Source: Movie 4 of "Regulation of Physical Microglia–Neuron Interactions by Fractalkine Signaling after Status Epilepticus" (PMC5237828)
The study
The authors image microglia, the brain's resident immune cells, in mouse cortex after experimental seizures or glutamate exposure, and test which signals affect how microglial processes move and contact neurons. One candidate is fractalkine, a neuronal chemokine whose receptor, CX3CR1, is found mainly on microglia.

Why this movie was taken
It compares acute brain slices from two genotypes after a 10-min treatment with 1 mM glutamate. Left: CX3CR1 GFP/+ (labelled CX3CR1+/-), with one working receptor copy. Right: CX3CR1 GFP/GFP (labelled CX3CR1-/-), a receptor knockout. GFP (green) replaces the receptor gene and marks microglial cell bodies and processes; neurons are not labelled. According to the methods, stacks of 15 planes, 3 µm apart, were taken every minute; how they were combined for display is not stated. The printed clock runs from 00:00 to 00:30, read as 30 min. Its zero relative to the glutamate treatment is not given. White arrows were added by the authors. Scale bar 25 µm.

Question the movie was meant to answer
How do microglial processes move after glutamate treatment, and does this depend on CX3CR1?

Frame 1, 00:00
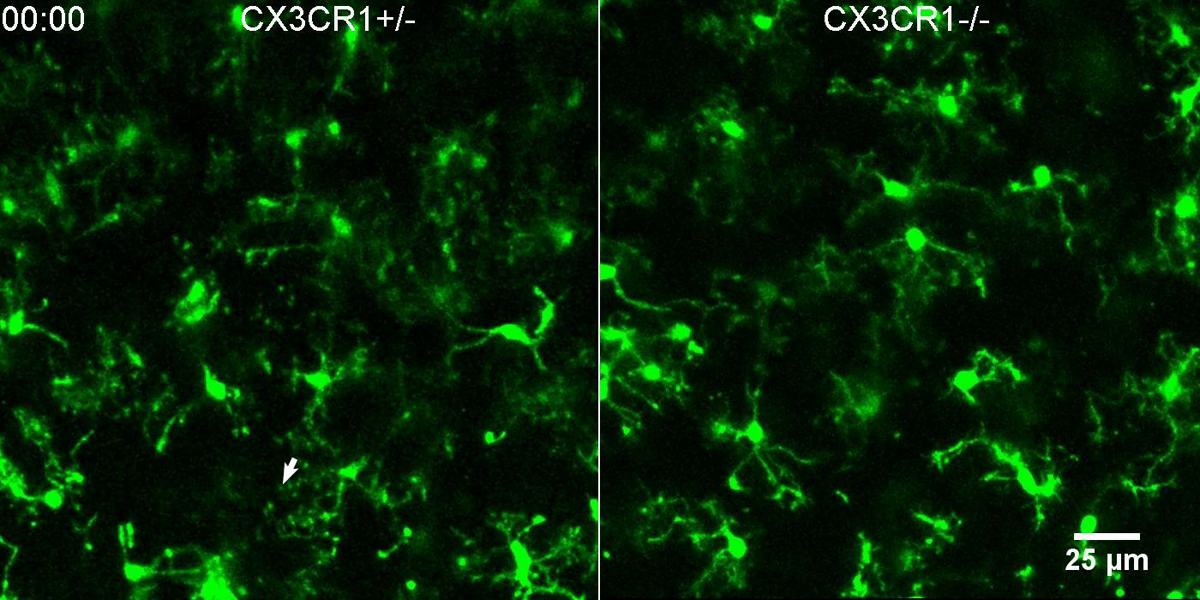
Microglia in these cortical slices divide the tissue among themselves, each cell body holding a territory that it samples with thin, actin-driven processes. In other work, such processes extend and retract within minutes while the body stays put, and they steer toward ATP and ADP through the receptor P2Y12. Glutamate probably reaches them indirectly: it excites neurons through NMDA receptors, and the neurons may then release purines or fractalkine. The comparison tests whether the response needs fractalkine's receptor, CX3CR1. Knockout cells lack that input but could still sense purines.

At clock zero, microglia of both genotypes are ramified, with separate, spaced cell bodies and branched processes, so losing CX3CR1 has not abolished the arbor. Some cells carry short, thick branches, but one frame cannot say whether slicing, glutamate or normal variation caused this. The heterozygous arbors look fainter and more broken, which may reflect a single GFP copy and branches leaving the imaged depth rather than real fragmentation. At the arrow, sparse fine tips border a nearly unlabelled area, where unseen neurons and other cells presumably lie, and no dense gathering of processes is evident there. Movement, and any response to glutamate, cannot yet be judged.

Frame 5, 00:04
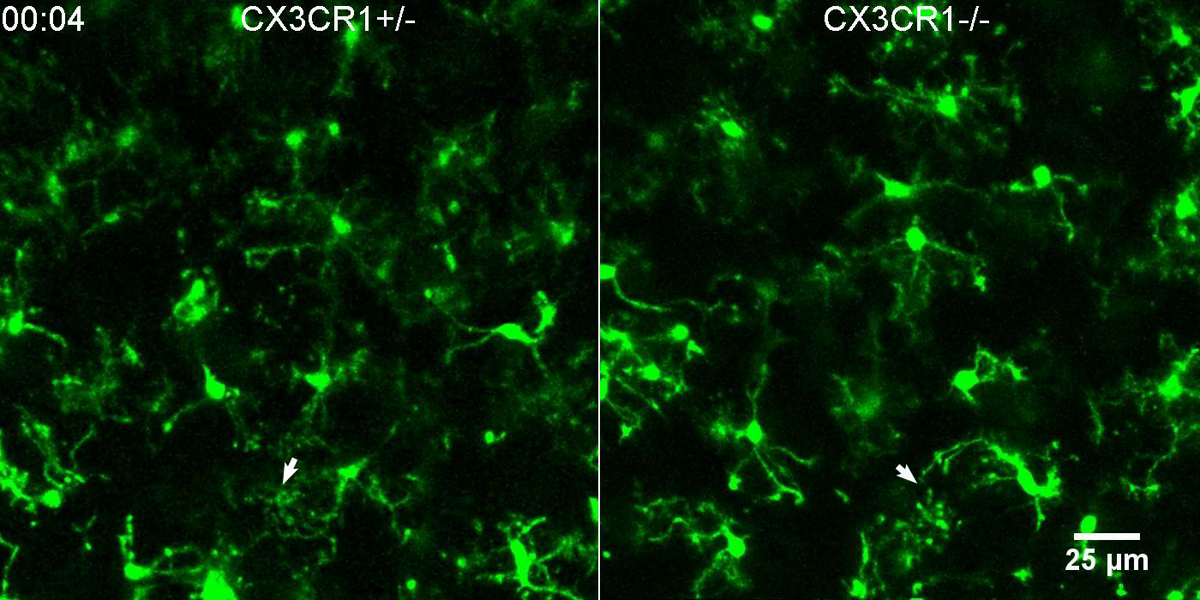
Microglia of both genotypes are moving fine processes while their cell bodies hold position, as actin-driven remodelling at branch tips allows. At the heterozygous arrow, scattered fine tips become a denser mesh that fills the edge of a previously almost empty patch and is already tightening near the arrow by minute 4. In the knockout, a fan of swollen tips appears around a short, thick branch that itself stays in place, while more swollen tips spread from a neighbouring arbor. From the opposite side, another knockout process advances nearly 10 µm behind a swollen tip and almost reaches the marked site by minutes 3-4.

In brain slices, ATP makes processes extend with bulbous tips through P2Y12, and activating NMDA receptors is enough to trigger such extension (PMC7769883). Local purines are therefore a plausible guide in both genotypes. An unseen neuron could be the source, but no neuronal contact can be shown here.

Losing CX3CR1 has thus not blocked local remodelling by several processes at once. Whether it changes how often processes gather, or how long they stay, remains open; some tips may also be crossing the imaged depth.

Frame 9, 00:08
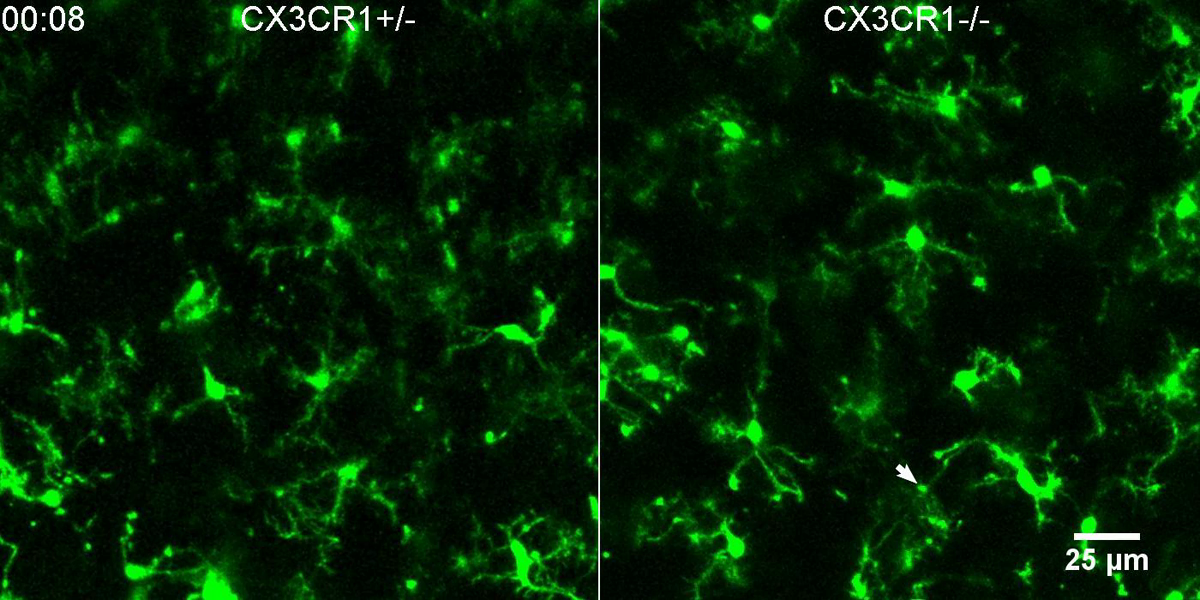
Microglial processes are now converging on single points, which goes beyond the scattered exploration seen earlier. In the heterozygous slice, the loose mesh draws together into a compact node by minute 5, about 4 µm across, with curved processes from the neighbouring territory trailing from it. The node is strongest around minutes 6–7 and has shrunk by minute 8, while many of the trailing processes persist, so the gathering loosens without the arbor collapsing.

In the knockout, the swollen tips thin into streaming processes that meet the process from the opposite arbor, and together they form a compact node of about 3 µm at minutes 7–8. Processes from more than one direction therefore share a target without CX3CR1, so the receptor is not strictly required for focal convergence.

A brief, point-like attractant would explain this: probably a short purine release that tips climb through P2Y12 and abandon as it fades. In this study's two-colour recording (Movie 3), a node sits on a labelled dendrite, but no neuron is visible here. One site per genotype cannot show whether CX3CR1 alters frequency.

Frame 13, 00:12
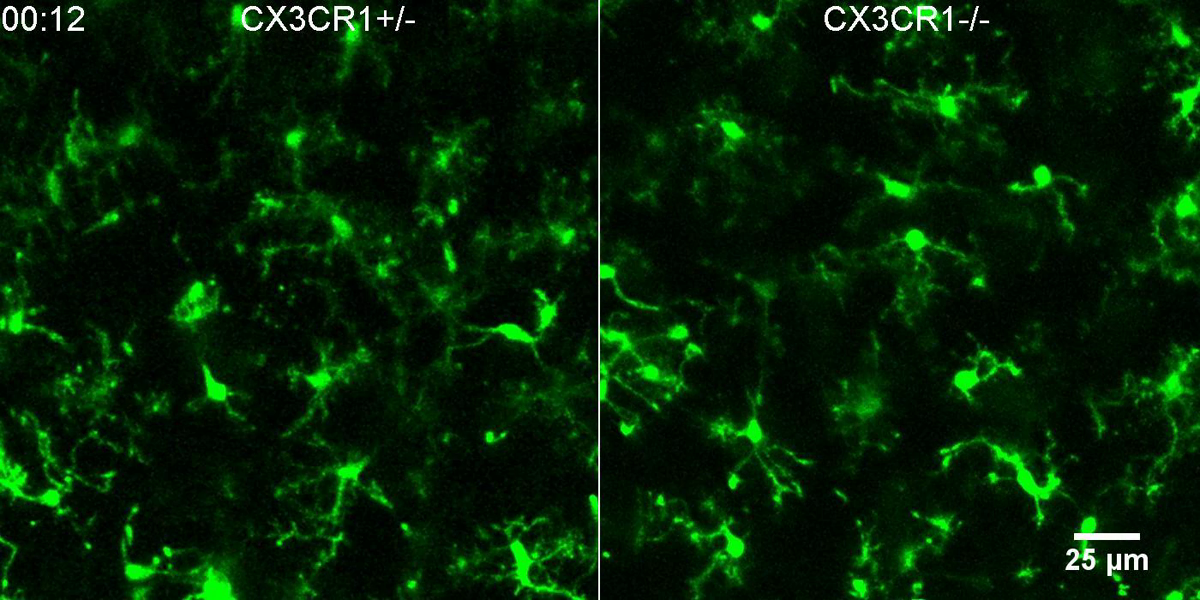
Microglial processes are now disengaging in both genotypes, so convergence looks like a transient visit. In the heterozygote, only a faint remnant of the node stands at the arrow at minutes 9–10. Most of the trailing processes shorten and thin, but one still ends at the old site with a slightly swollen tip at minute 12, so release is not complete. In the knockout, the node has largely dissolved by minute 9 and is gone by minute 10. The processes that streamed in from one side withdraw to a short, spiky tuft about 20 µm away, and the strand from the opposite arbor pulls back too.

Retraction over a few minutes fits actin-based process dynamics and would be expected if a local cue, probably purines, decayed or was broken down by ectonucleotidases. A field-wide focus shift or GFP bleaching is unlikely, because the tissue does not drift and neighbouring arbors keep their brightness. Withdrawal is not limited to the two sites, however: a heterozygous cell elsewhere is drawing in both of its main processes.

CX3CR1 is therefore not strictly required for release either; two sites cannot reveal differences in frequency or duration.

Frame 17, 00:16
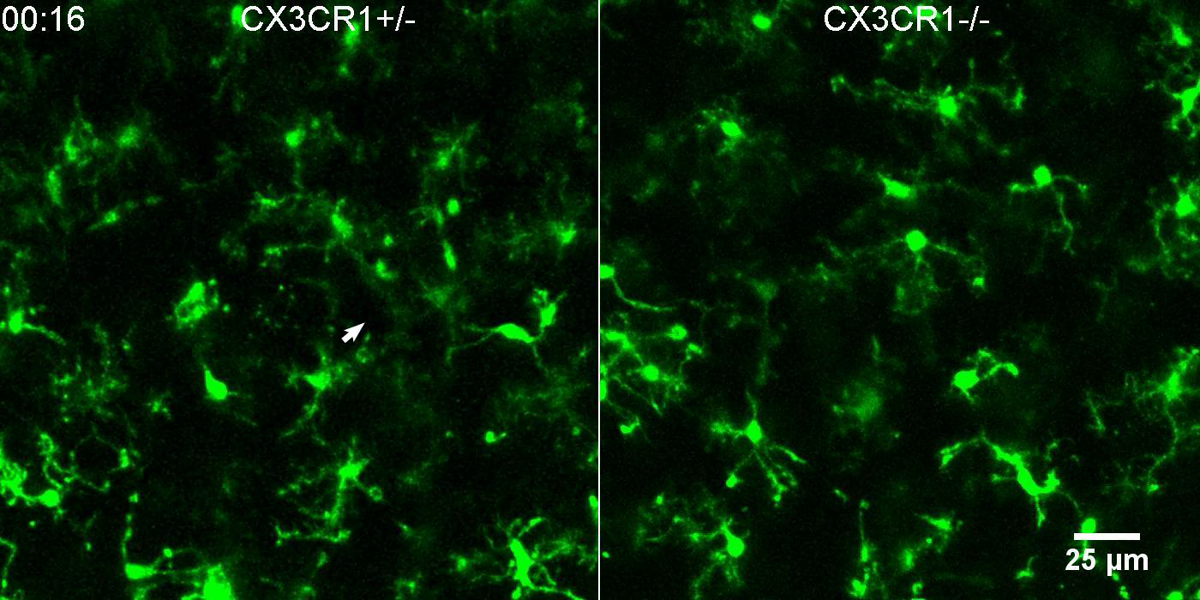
Microglia of both genotypes continue local remodelling, and one heterozygous cell closes a loop of processes around an unlabelled space nearly 20 µm wide. At minute 12 a curved process bounds one side of that space and other tips bound the opposite side, with a gap between them. By minutes 13–14 the tips meet, and by minute 16 they have collected into a compact cluster at the meeting point. The space could hold an unseen neuronal body, or a vessel cut across, so wrapping is only a guess.

Elsewhere another heterozygous cell has almost finished drawing in its main processes, leaving a nearly bare, tapered body. Growth and withdrawal therefore proceed independently in neighbouring cells.

Knockout cells also explore actively. One extends a straight process with a swollen tip by about 8 µm from the arbor that had streamed toward the earlier focus. The spiky tuft sends out a similar but shorter process, then withdraws it by minute 16.

No new focal gathering stands out in either slice; at the newly marked heterozygous site, faint processes only border a dark gap. This pause fits brief, local cues, perhaps purines, rather than a sustained tissue-wide signal.

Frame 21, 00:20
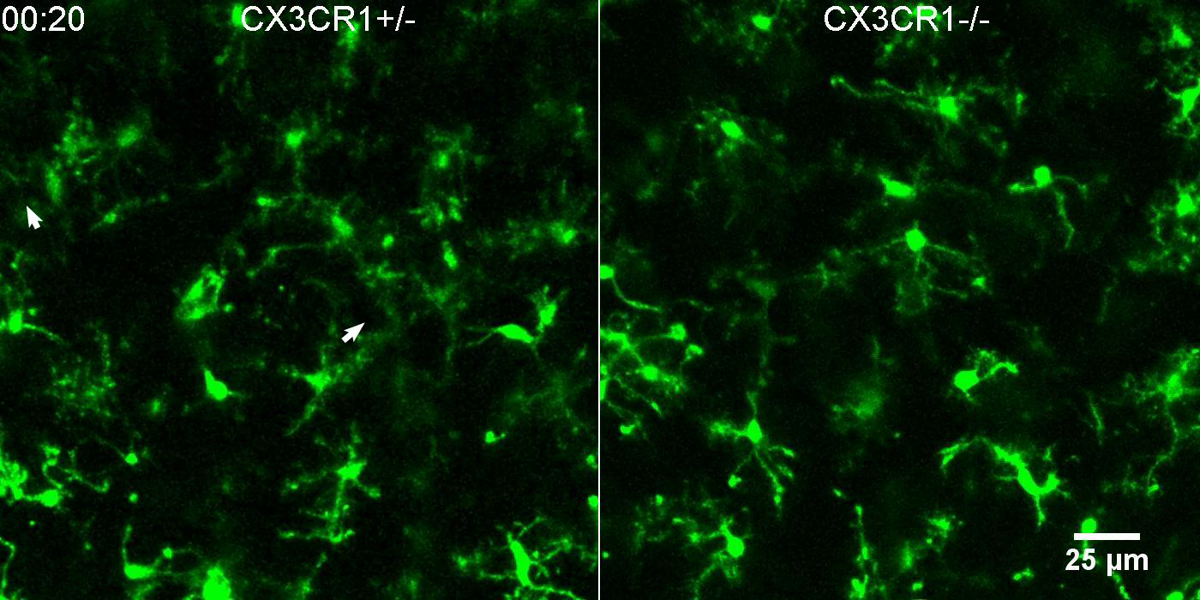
Heterozygous microglia are beginning to invade a gap that had been empty since the start. At the arrow set among several arbors, the processes bordering the dark space stay at its edge through minute 18, then push inward as a fine mesh at minutes 19–20. There is no node yet; this resembles the mesh stage that preceded the first convergence. A second arrow now marks fine processes beside another arbor, where no gathering is evident.

In the heterozygous loop, the tips at the meeting point condense into one round bulb by minute 19. The thin arc still runs from it around the unlabelled space, so the enclosure is holding rather than retracting. Near the same cells, a neighbouring process extends roughly 10 µm and joins a small swollen tip that had appeared by minute 18, so brief tip-to-tip meetings also occur away from the marked sites.

Knockout cells stay motile: the straight, bulb-tipped process is longest around minute 17, at more than 20 µm, then shortens, and another long process becomes smoother. CX3CR1 is thus not needed for extension or withdrawal of single processes, but relative convergence rates remain untested.

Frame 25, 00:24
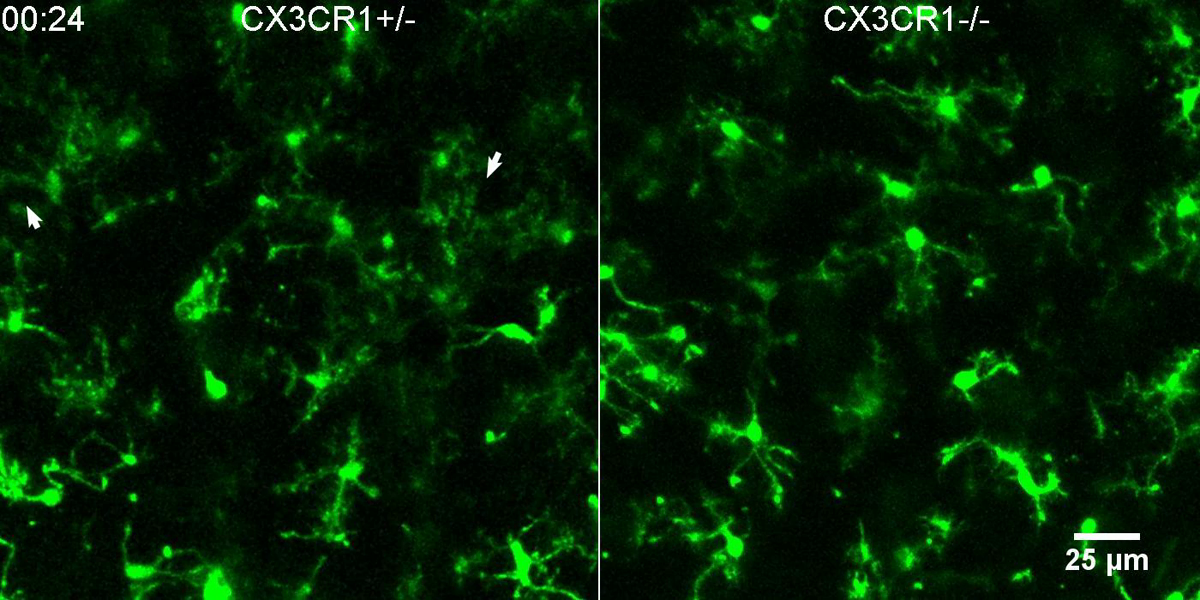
Heterozygous microglia are converging again: processes from neighbouring arbors fill the formerly empty gap at the central arrow and draw together into a new node. The mesh spreads across the space through minute 22, and by minutes 23–24 a small bright spot stands out where there was no signal 5 min earlier, while the surrounding mesh begins to thin. This repeats the mesh-to-node sequence of the first event, as expected if tips steer inward toward a brief local source, probably of purines.

Below the newest heterozygous arrow, a knot of short, swollen tips loosens after minute 21 into thinner strands, several extending toward the arrow by minutes 23–24. That site is therefore still in its gathering phase while the central one is already compact, so foci form independently rather than in one synchronous wave.

The heterozygous loop stays closed around its unlabelled space. The nearly bare heterozygous cell puts out one thin process, then withdraws it by minute 24, so it can still extend.

Knockout cells remodel too: one fans out finer side branches while other processes shorten. None clearly converges, but this interval alone cannot establish a genotype difference.

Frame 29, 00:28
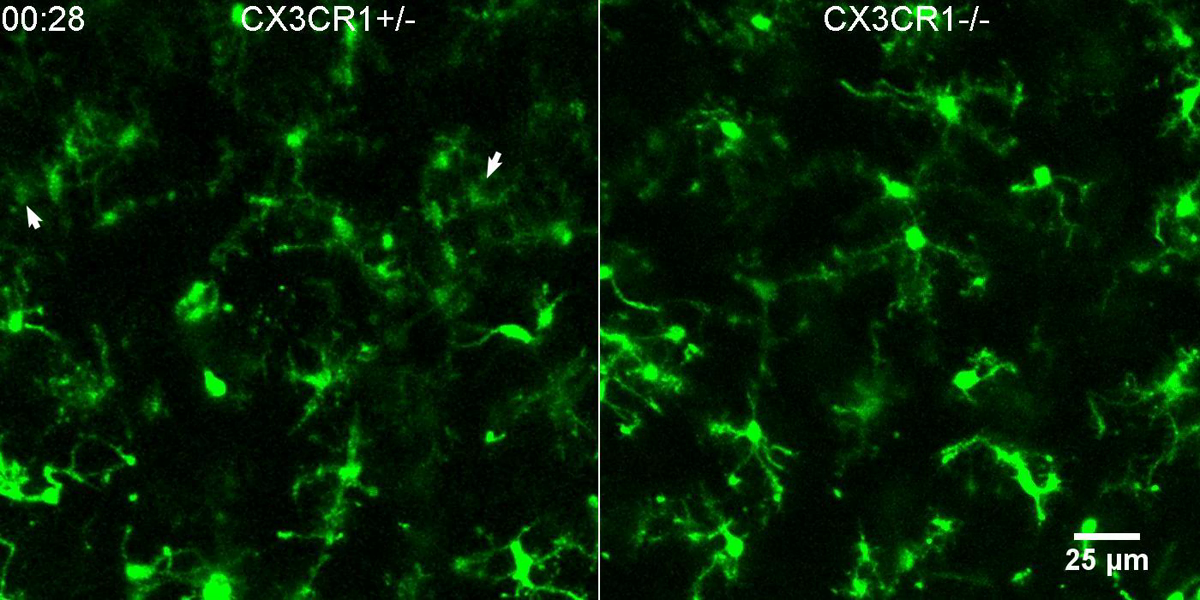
Heterozygous microglia are releasing one focus while building others. The node at the central site is brightest at minute 25, about 3 µm across, and by minute 28 has faded to about half as the surrounding mesh clears. This cycle of gathering and release, over several minutes, resembles the first event and fits a short-lived local cue.

At the arrow beside the former knot of swollen tips, fine strands form a loose mesh through minutes 25–26. By minutes 27–28 they condense into a denser patch, joined by a curved process from the opposite side, again as expected if tips climb a brief purine gradient. At the remaining heterozygous arrow, hazy strands thicken at minute 27 into a spot by minute 28; this is probably another gathering, though a process entering the imaged depth is possible.

Not all remodelling is convergence: one heterozygous process tip stretches from a bulb into a short bar, and the loop stays closed.

Knockout microglia keep adjusting fine branches, but no new focus is evident. The contrast is compatible with CX3CR1 making convergence more frequent, yet the earlier knockout event shows it is not essential, and counts across slices are needed.

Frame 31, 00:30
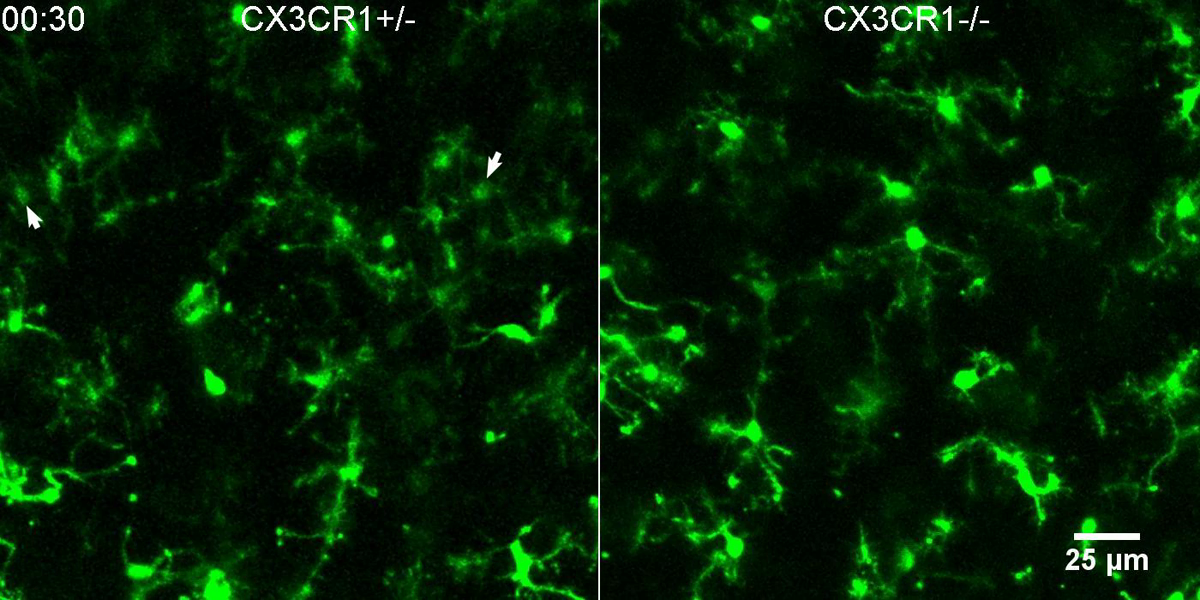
Heterozygous microglia are still focusing processes at two sites as the recording ends, while the central node has dispersed. At the arrow where a mesh had condensed, the gathering tightens into a distinct node about 5 µm across, with fine strands leading to it. At the other marked site, the hazy patch also condenses into a compact spot of similar size that is bright and stable through minute 30. It is therefore probably a second gathering, although a process entering the imaged depth is not excluded. Neither site is followed to release, so how long these two last is unknown.

The central site is nearly dark again by minute 30, so release continues next to new convergence. The heterozygous loop also opens as one arm's tip separates from the bulb, so that enclosure was temporary.

Knockout arbors change only slightly and form no new focus. Across the movie, processes gather at four marked heterozygous sites but at only one marked knockout site. This suggests that CX3CR1 promotes convergence without being essential, but proof needs counts across slices, and untreated controls to show that glutamate triggers it.

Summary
Cortical microglia mostly keep their cell bodies in place while remodelling fine processes, probably by actin turnover at the tips. In other slices, NMDA-receptor activation is enough to draw processes out through P2Y12 (PMC7769883), so glutamate probably acts by exciting neurons that release purines.

At minute 0 both genotypes were ramified. In the heterozygote, scattered tips formed a mesh by minute 4, condensed into a node at minutes 5-8 and largely dispersed by minute 12. In the knockout, swollen tips and a process from an opposite arbor met in a node at minutes 7-8, which was gone by minute 10. From minutes 12 to 18, single processes extended and retracted, and a heterozygous loop closed around an unlabelled space. Heterozygous processes then invaded an empty gap from minutes 19-20, formed a node at minutes 23-27 and left by minute 30. Two further heterozygous sites condensed from minutes 27-28 and persisted to the end. Knockout processes stayed motile without a clear new focus. These gatherings probably track brief, local cues.

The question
Partly answered. In these glutamate-treated slices, processes gather as a mesh, tighten into a node a few micrometres wide, and let go. All three events followed to release held their node for only about 2-5 min. CX3CR1 is not essential, because knockout processes converge at minutes 7-8. The heterozygote shows four marked gatherings, one of them possibly a process entering the imaged depth; the knockout shows one. This suggests that CX3CR1 makes convergence more frequent. However, there is one field per genotype, the authors chose the sites, and starting arbors and imaging clarity differ. Other work points both ways: knockout processes respond less effectively to ATP in hippocampal slices (PMC4379915) but extend farther and faster toward cortical laser lesions (PMC13476746). There is no untreated slice or wild type here, so neither dependence on glutamate nor a normal rate is established. Neuronal contact cannot be seen.

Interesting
1. One heterozygous microglia draws in its two main processes, from more than 20 µm long at minute 6 to almost nothing by minute 16. It briefly puts out a thin process at minutes 20-22, then ends as a smooth, teardrop-shaped body that keeps its GFP. It may be becoming amoeboid or be injured, or some branches may have left the imaged depth. The change is clear, its cause uncertain. Full stacks with a death dye and longer imaging would help.

2. The heterozygous cell beside the first node swaps its bushy arbor for a sparser one, then by minute 30 for one elongated along a single axis. Convergence may be followed by wider arbor reorganisation; I am moderately sure of the reshaping, but not of the link. Arbors with and without prior convergence could be traced in 3D.

3. Heterozygous processes encircle an unlabelled space nearly 20 µm wide. The loop closes at minutes 13-14, stays closed for about 15 min and opens at minute 30. They could be wrapping a neuronal body or a vessel, or merely overlap in projection. The loop is fairly certain, its target a guess. Neuronal and vascular labels could identify it.

